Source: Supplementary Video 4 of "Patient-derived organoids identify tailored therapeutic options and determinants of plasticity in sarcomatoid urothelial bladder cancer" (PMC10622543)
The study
The authors grow organoids from a patient with sarcomatoid urothelial bladder cancer (SarBC-01) and from patients with conventional urothelial carcinoma (the UroBC lines), and compare their appearance, molecular features, behaviour in culture and drug responses.

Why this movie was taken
It is one of four invasion-assay movies, one per line (SarBC-01, UroBC-01, UroBC-16, UroBC-22). This one is UroBC-22, a conventional urothelial carcinoma line, untreated; the assay used passage 9. Single cells from organoids were plated in U-shaped low-adherence wells (125 to 1000 per well; the number here is not stated) and left 5–8 days to form spheroids. About 70% of the medium was then replaced with Matrigel, and wells were imaged in an Incucyte live-cell system for the following 7 days. Single bright-field view, no fluorescent marker. No clock or scale bar is visible in the frames supplied; the frame interval is not stated.

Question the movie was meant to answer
Do the UroBC-22 cell masses change in size, outline or spread into the surrounding Matrigel over time, and if so how?

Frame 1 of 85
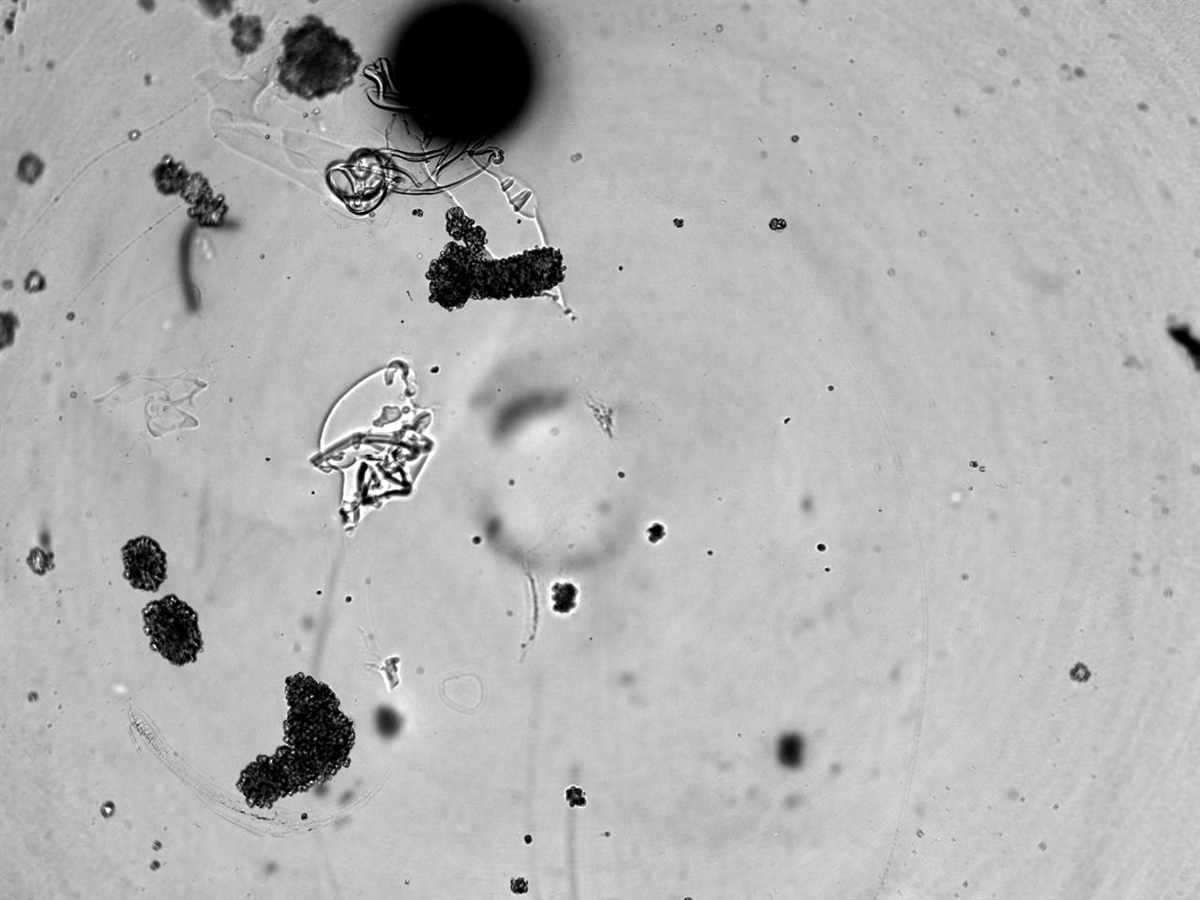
UroBC-22 is a line of conventional urothelial carcinoma cells, an epithelial tumour whose cells normally hold together through junctions such as E-cadherin. Dissociated cells kept off the plastic should re-aggregate, tighten those contacts and round up into a spheroid. The added Matrigel, rich in laminin and collagen IV, gives integrins something to grip. The assay asks what the cells do with it: divide and expand as a cohesive mass, reshape and compact, or loosen contacts and send protrusions, strands or single cells into the gel.

At the start, the cells have assembled into many separate masses rather than one spheroid. Some are compact ovals, but others are a crescent and a lobed bar, which suggests smaller clumps that stuck together without fully rounding, so cohesion has probably not smoothed them into minimal-surface shapes. Rounded cells bulge individually along every sharp margin, giving a knobbly edge; the masses are thick enough to block most transmitted light, so their interiors, including any lumen or dead core, cannot be judged. Small clusters and single cells or fragments lie apart, some at other depths and out of focus. They were probably never incorporated, so they should not be counted as invaders. No strands or spindle cells extend from the masses: this is the pre-invasion baseline.

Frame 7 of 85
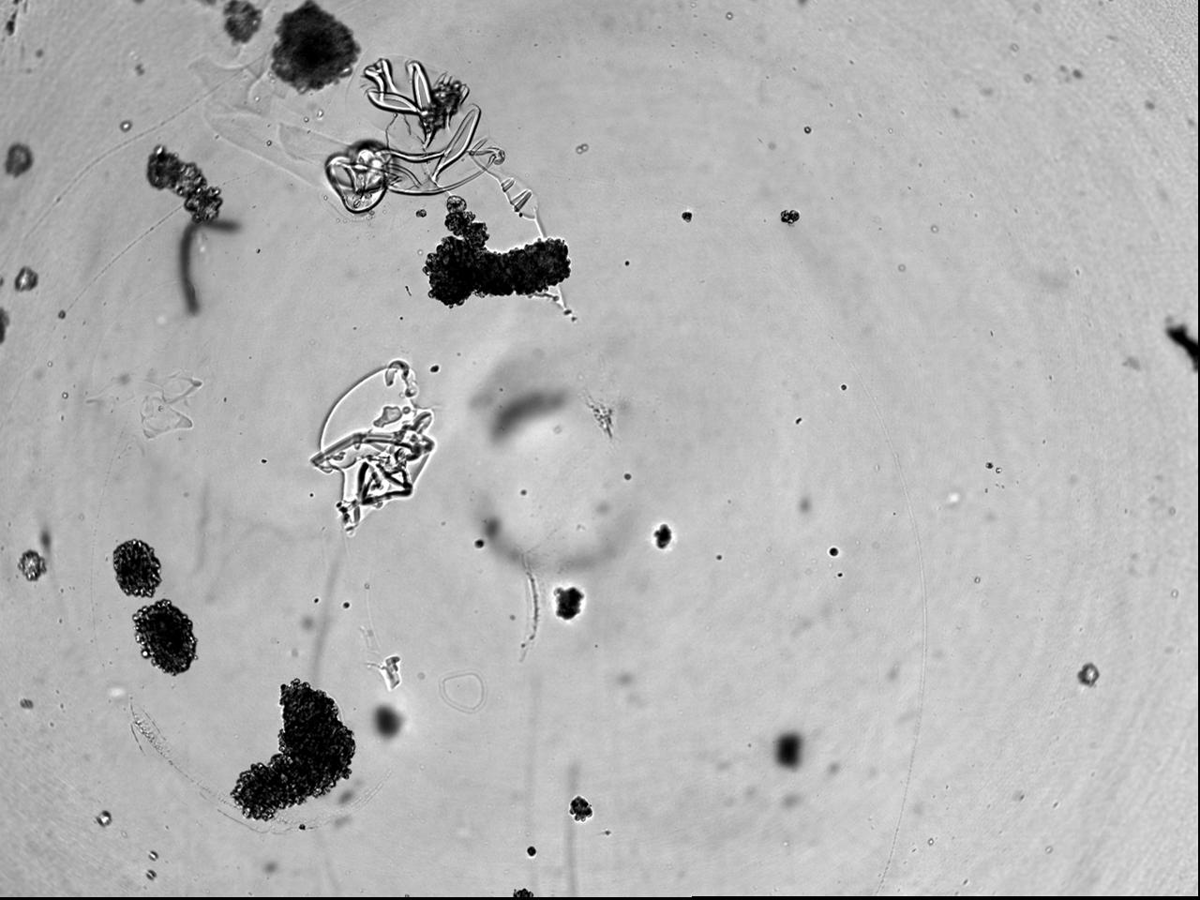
The UroBC-22 masses remain cohesive, and no invasion has begun. Their cells still bulge individually around the edges, while the crescent and lobed bar keep their basic shapes instead of rounding up, so neither surface tension from cell adhesion nor contraction is visibly remodelling them yet.

The masses, small clusters and lone cells shift slightly outward together, away from the middle of the well, while marks and debris on the plastic stay put. Such a shared displacement of cells on all sides indicates passive carriage by the gel, probably as it swells or settles after being added, with the shrinking air bubble perhaps contributing. Migrating carcinoma cells would take more independent paths.

Bar, crescent and ovals all become about 4–5% wider, and their interiors darken. The lone cells and small clusters spread apart by about 3% over the same interval, so gel stretch could supply much of this change; early proliferation, tilting or focus could supply the rest. No strands or protrusions enter the Matrigel, so integrin contact with matrix, if established, has not yet led to visible spreading.

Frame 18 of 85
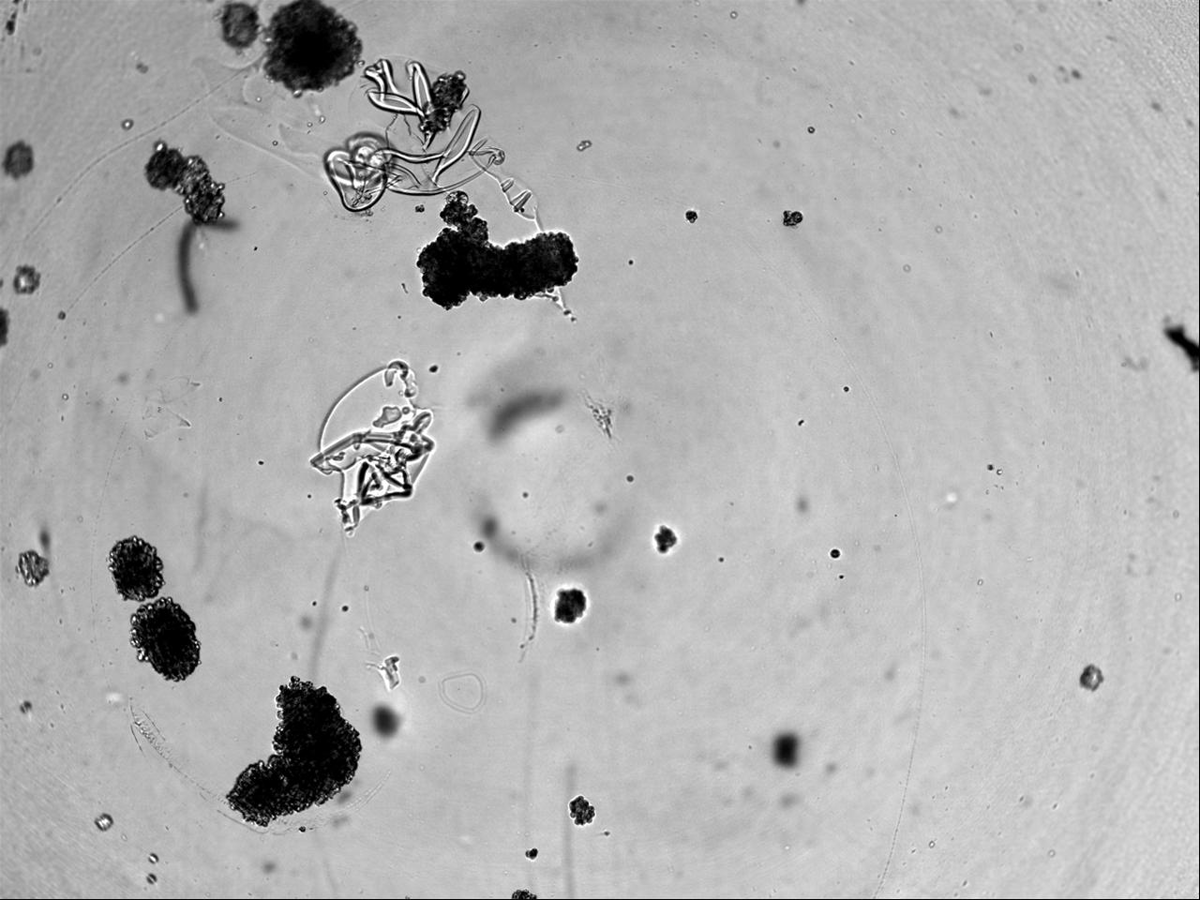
The UroBC-22 masses are now expanding as cohesive bodies, most likely because their cells are dividing and staying attached. The bar, crescent and ovals each widen by about a tenth, gradually and on all sides, so the two neighbouring ovals almost touch. Nearby lone cells move outward by only about 1% of their distance from the well centre, so gel stretch, which I left open earlier, explains little of this growth. If the 85 frames cover the seven days evenly, about a day has passed, enough for some cells to divide. Cell swelling or loosening could contribute, but the interiors stay dense, arguing against simple flattening.

The bar's rim looks smoother, perhaps as its surface cells pack more tightly, though focus could contribute; the ovals stay knobbly. The crescent keeps its concavity, so growth outpaces any rounding. The small clusters near and below the well centre grow proportionally at least as fast, by about 13–20%, and a compact body below the well centre turns from a smooth oval into a lobed group of two or three cells, probably by division. The isolated single cells stay round and enlarge little. No strands or escaping cells enter the Matrigel: this is expansion, not dispersal.

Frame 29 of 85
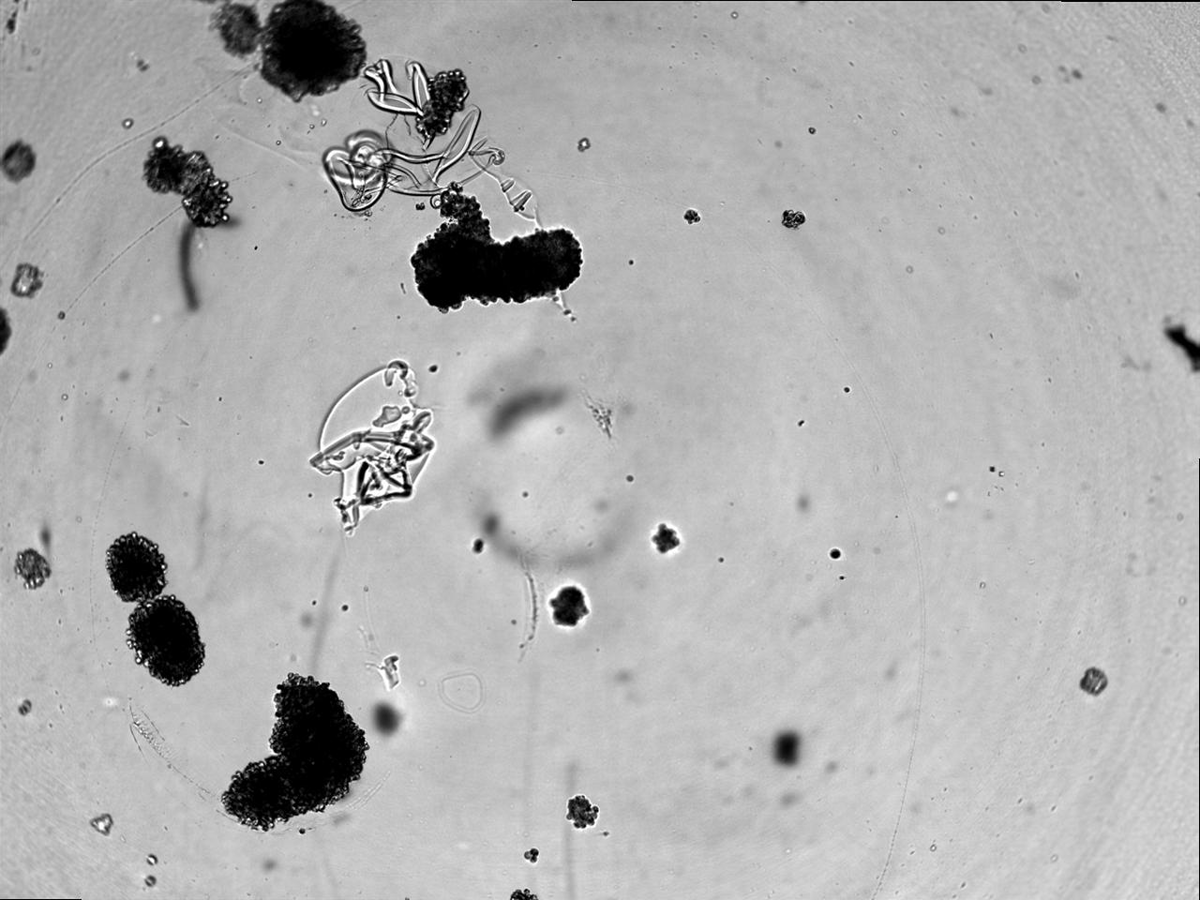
The UroBC-22 carcinoma cells keep enlarging their masses as joined units, at roughly the pace of the previous interval, which fits continued division with daughters retained. Bar, crescent and ovals gain about 7–12% in width, steadily rather than in bursts. If thickness grows in proportion, that adds roughly a quarter to a third in volume, but bright field cannot separate division from swelling.

The two ovals now meet. Their growing edges closed the gap, but the outlines remain distinct, so this is contact, not yet fusion. The crescent keeps its notch, so adhesion and surface contraction still do not round it up.

An isolated round cell just left of the well-centre clusters appears to divide: about halfway through the interval it elongates between one frame and the next, and it ends as two joined lobes. This is a single-cell view of the division with retention inferred for the masses. The small clusters keep widening by about 13–20% and become lobed. Another lone dense sphere, to the right of the well centre, stays round and barely enlarges; it may be dead, quiescent or simply between divisions. One peripheral cluster turns from round to triangular, possibly spreading, but no strands or detached cells leave the large masses.

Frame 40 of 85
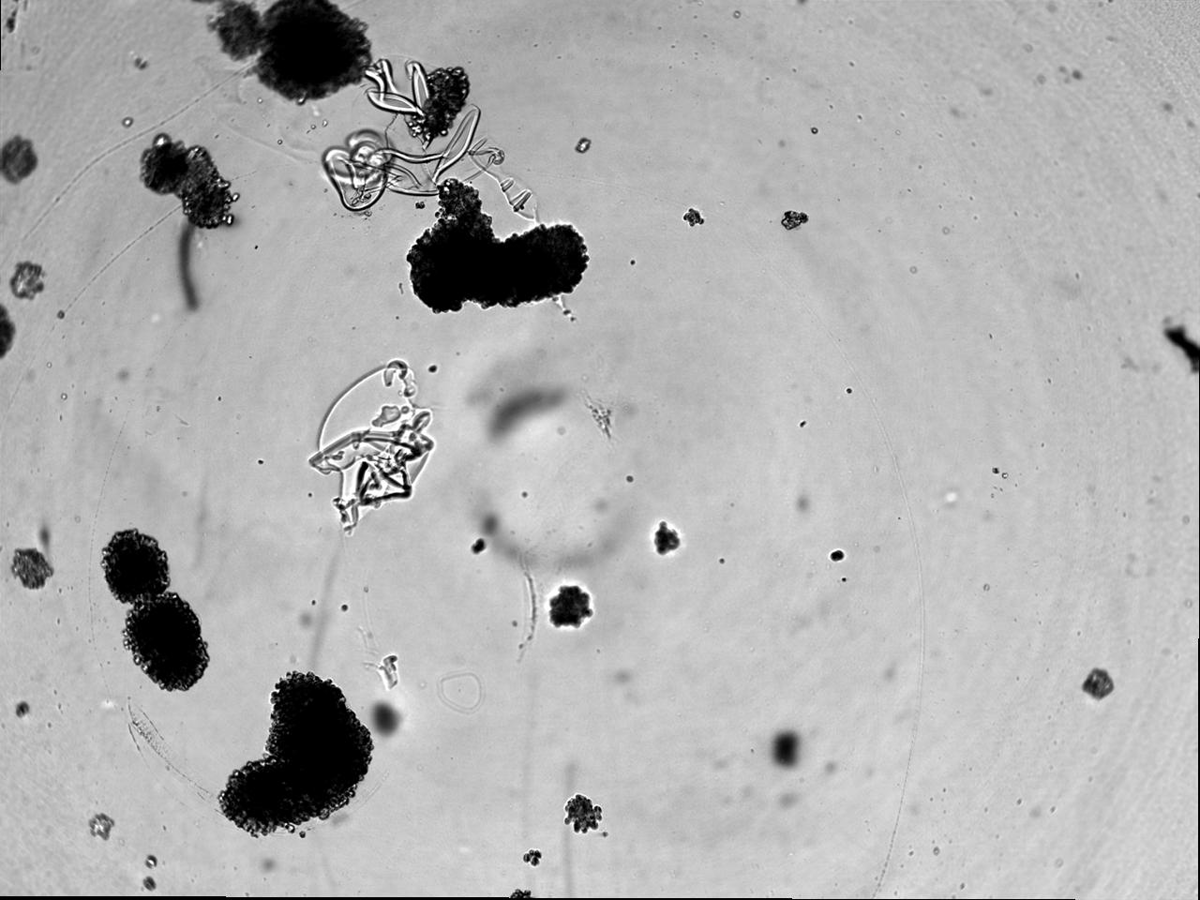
UroBC-22 carcinoma cells continue to enlarge their masses without leaving them, at a similar steady pace: the bar and crescent gain about 5–8% in width and the ovals about 10%. Continued division with daughters retained remains the likeliest cause.

The lone dense sphere right of the well centre is alive after all. It swells slightly while round, then elongates within one frame near the end of the interval, as expected for a cell entering division.

Touching groups join more closely. The cleft in the small doublet narrows, and the bar's knobbly side lobe thickens and darkens into its body, probably as cells fill the gaps and adhesion broadens the contact. The two ovals still meet at a pinched neck, and the crescent keeps its notch, so growth and local joining outpace whole-mass rounding.

Small clusters bulge into berry-like lobes, and the peripheral triangle I took as possible spreading is now a compact, lobed cluster, so division or reorientation fits better than migration. Single rounded cells begin to stand out from two surfaces, the doublet's edge and the crescent's lower edge. They remain attached and round, so this is loose budding rather than invasion.

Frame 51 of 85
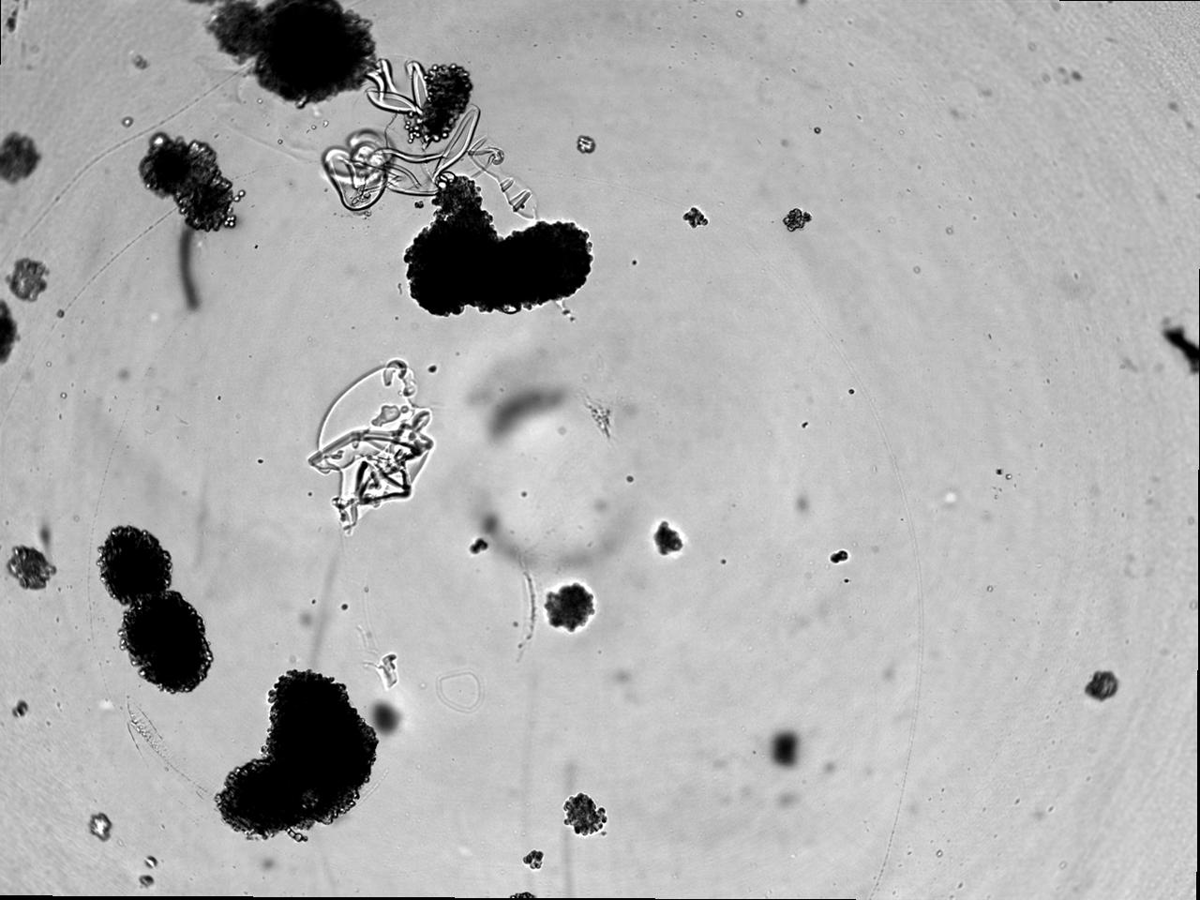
The lone carcinoma cell completes an apparent division: the elongated body pinches at its middle and becomes two joined lobes that stay together through the rest of the interval. A two-cell clump rotating into view is possible, but the progressive pinching after a long round phase favours division. The lone pair left of the well-centre clusters gains a third lobe by the end, probably a second division there, again with daughters held together.

The bar and crescent still expand, by only about 4–6% in width, slightly slower than before. Small clusters near the well centre and below it gain more, roughly 10–12%, and add lobes. Nutrient or space limits inside the large masses could explain this, but a growing surface layer also adds proportionally less width to a larger body.

The neck between the two ovals broadens as growth extends their contact, while the crescent keeps its notch. The rounded cell at the crescent's lower edge moves outward on a narrow neck and becomes a chain of about two cells that reaches a lone dark cell already lying there. A similar two-cell chain projects from the doublet. These are short files of rounded, attached cells; none is spindle-shaped, so they are weak evidence of outward extension, not clear invasion.

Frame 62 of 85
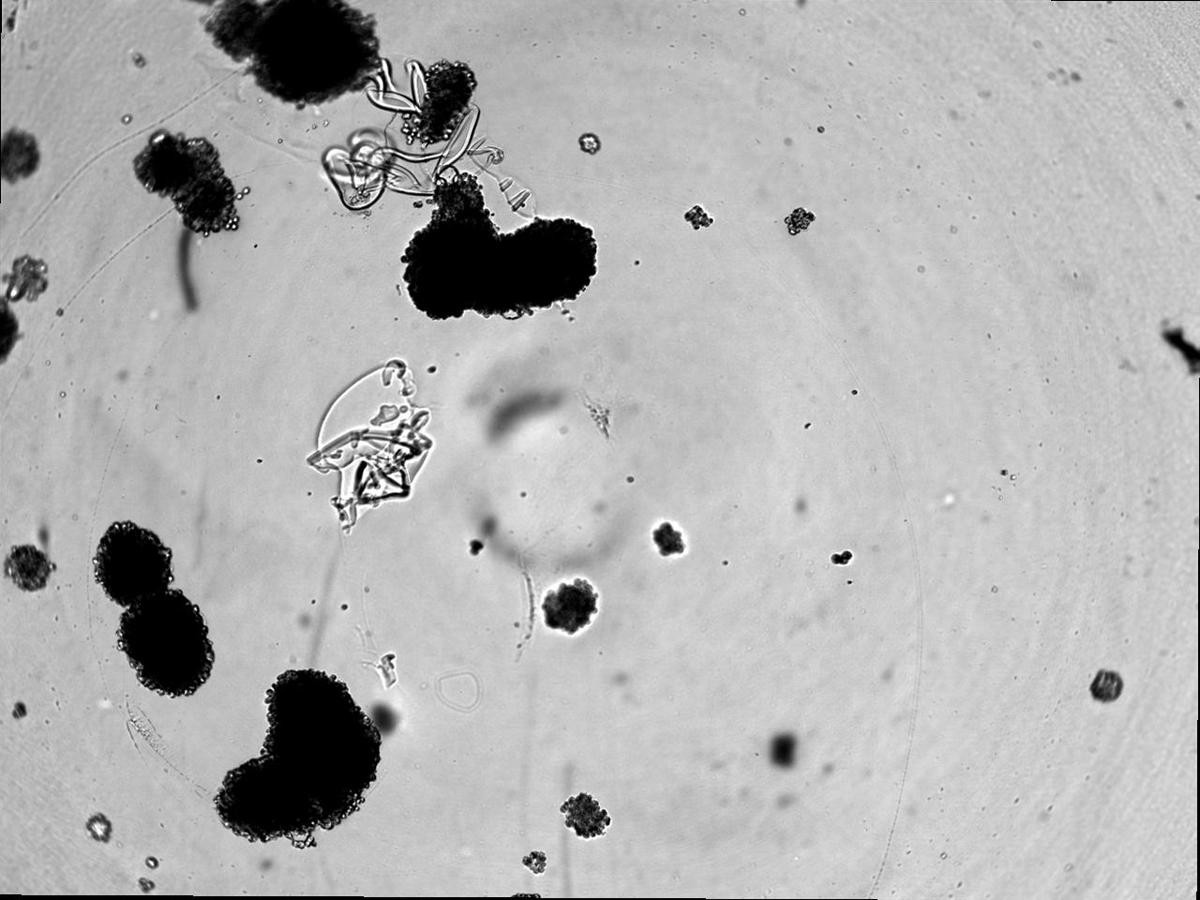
UroBC-22 continues to grow by cohesive expansion, but the bar now gains only about 3–5% in width, against roughly 6–8% for the ovals and 10–12% for the small clusters near the well centre and below it. The bar also adds less width per interval than it did early on, even in absolute terms. A surface layer of constant thickness would not predict that, so poorer nutrient supply, crowding or cell death in the unseen core may contribute.

The presumed daughters of the lone cell stay joined and begin to show a third bulge at the end, again favouring retention over dispersal. A small colony below the well centre, built from a single compact body, now has its cells around a clear gap; this could be loose packing rather than a lumen. The ovals remain pinched at their neck and the crescent keeps its notch, so neither cell rearrangement nor contraction is merging or rounding them appreciably.

The chain at the crescent's lower edge lengthens to about three or four rounded cells, curves back toward the mass and stays in contact with it, with the lone dark cell at its outer side. Its gain in cells favours living, dividing cells at a loose edge over dead cells being shed. A pale rounded outline also appears under the bar, perhaps a swollen or blebbing cell. No spindle cells enter the Matrigel.

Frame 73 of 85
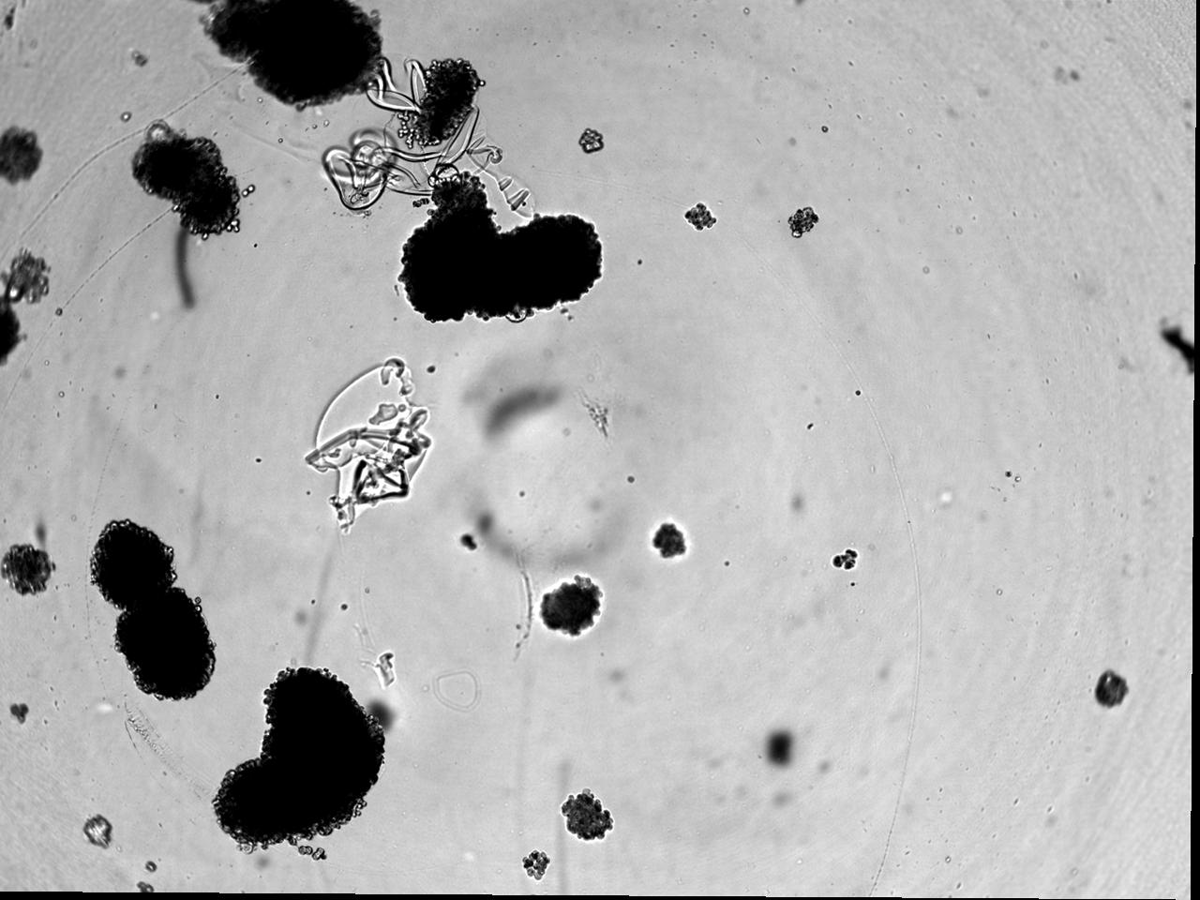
The lone cell's descendants appear to be dividing again, out of step with each other. The joined pair becomes a three-lobed group in the first third of the interval and has about four lobes by its end. This stepwise gain in lobes makes the earlier division more convincing than a rotating clump, and all the apparent daughters stay attached in the gel. A single founder is thus probably building a small colony, as expected if the larger masses grow by division with retention.

The bar and crescent still widen by only about 3–5%, the ovals by slightly more, and the cluster near the well centre by roughly 10%, so growth continues to depend on size. The ovals' neck and the crescent's notch persist. The colony below the well centre adds cells and its central gap becomes less distinct, so loose packing explains it better than a stable lumen.

A few cells now leave a mass. The chain below the crescent loses its connection early in the interval and separates into two rounded pairs, one still joined to the lone dark cell. The pairs lie only about a cell's width from the edge and from each other, and none is spindle-shaped. The simplest reading is local loosening of cell contacts, with growth pushing the pairs apart, though slow movement by the cells is possible. The three-lobed colony left of the well-centre clusters also begins to shift outward as a unit.

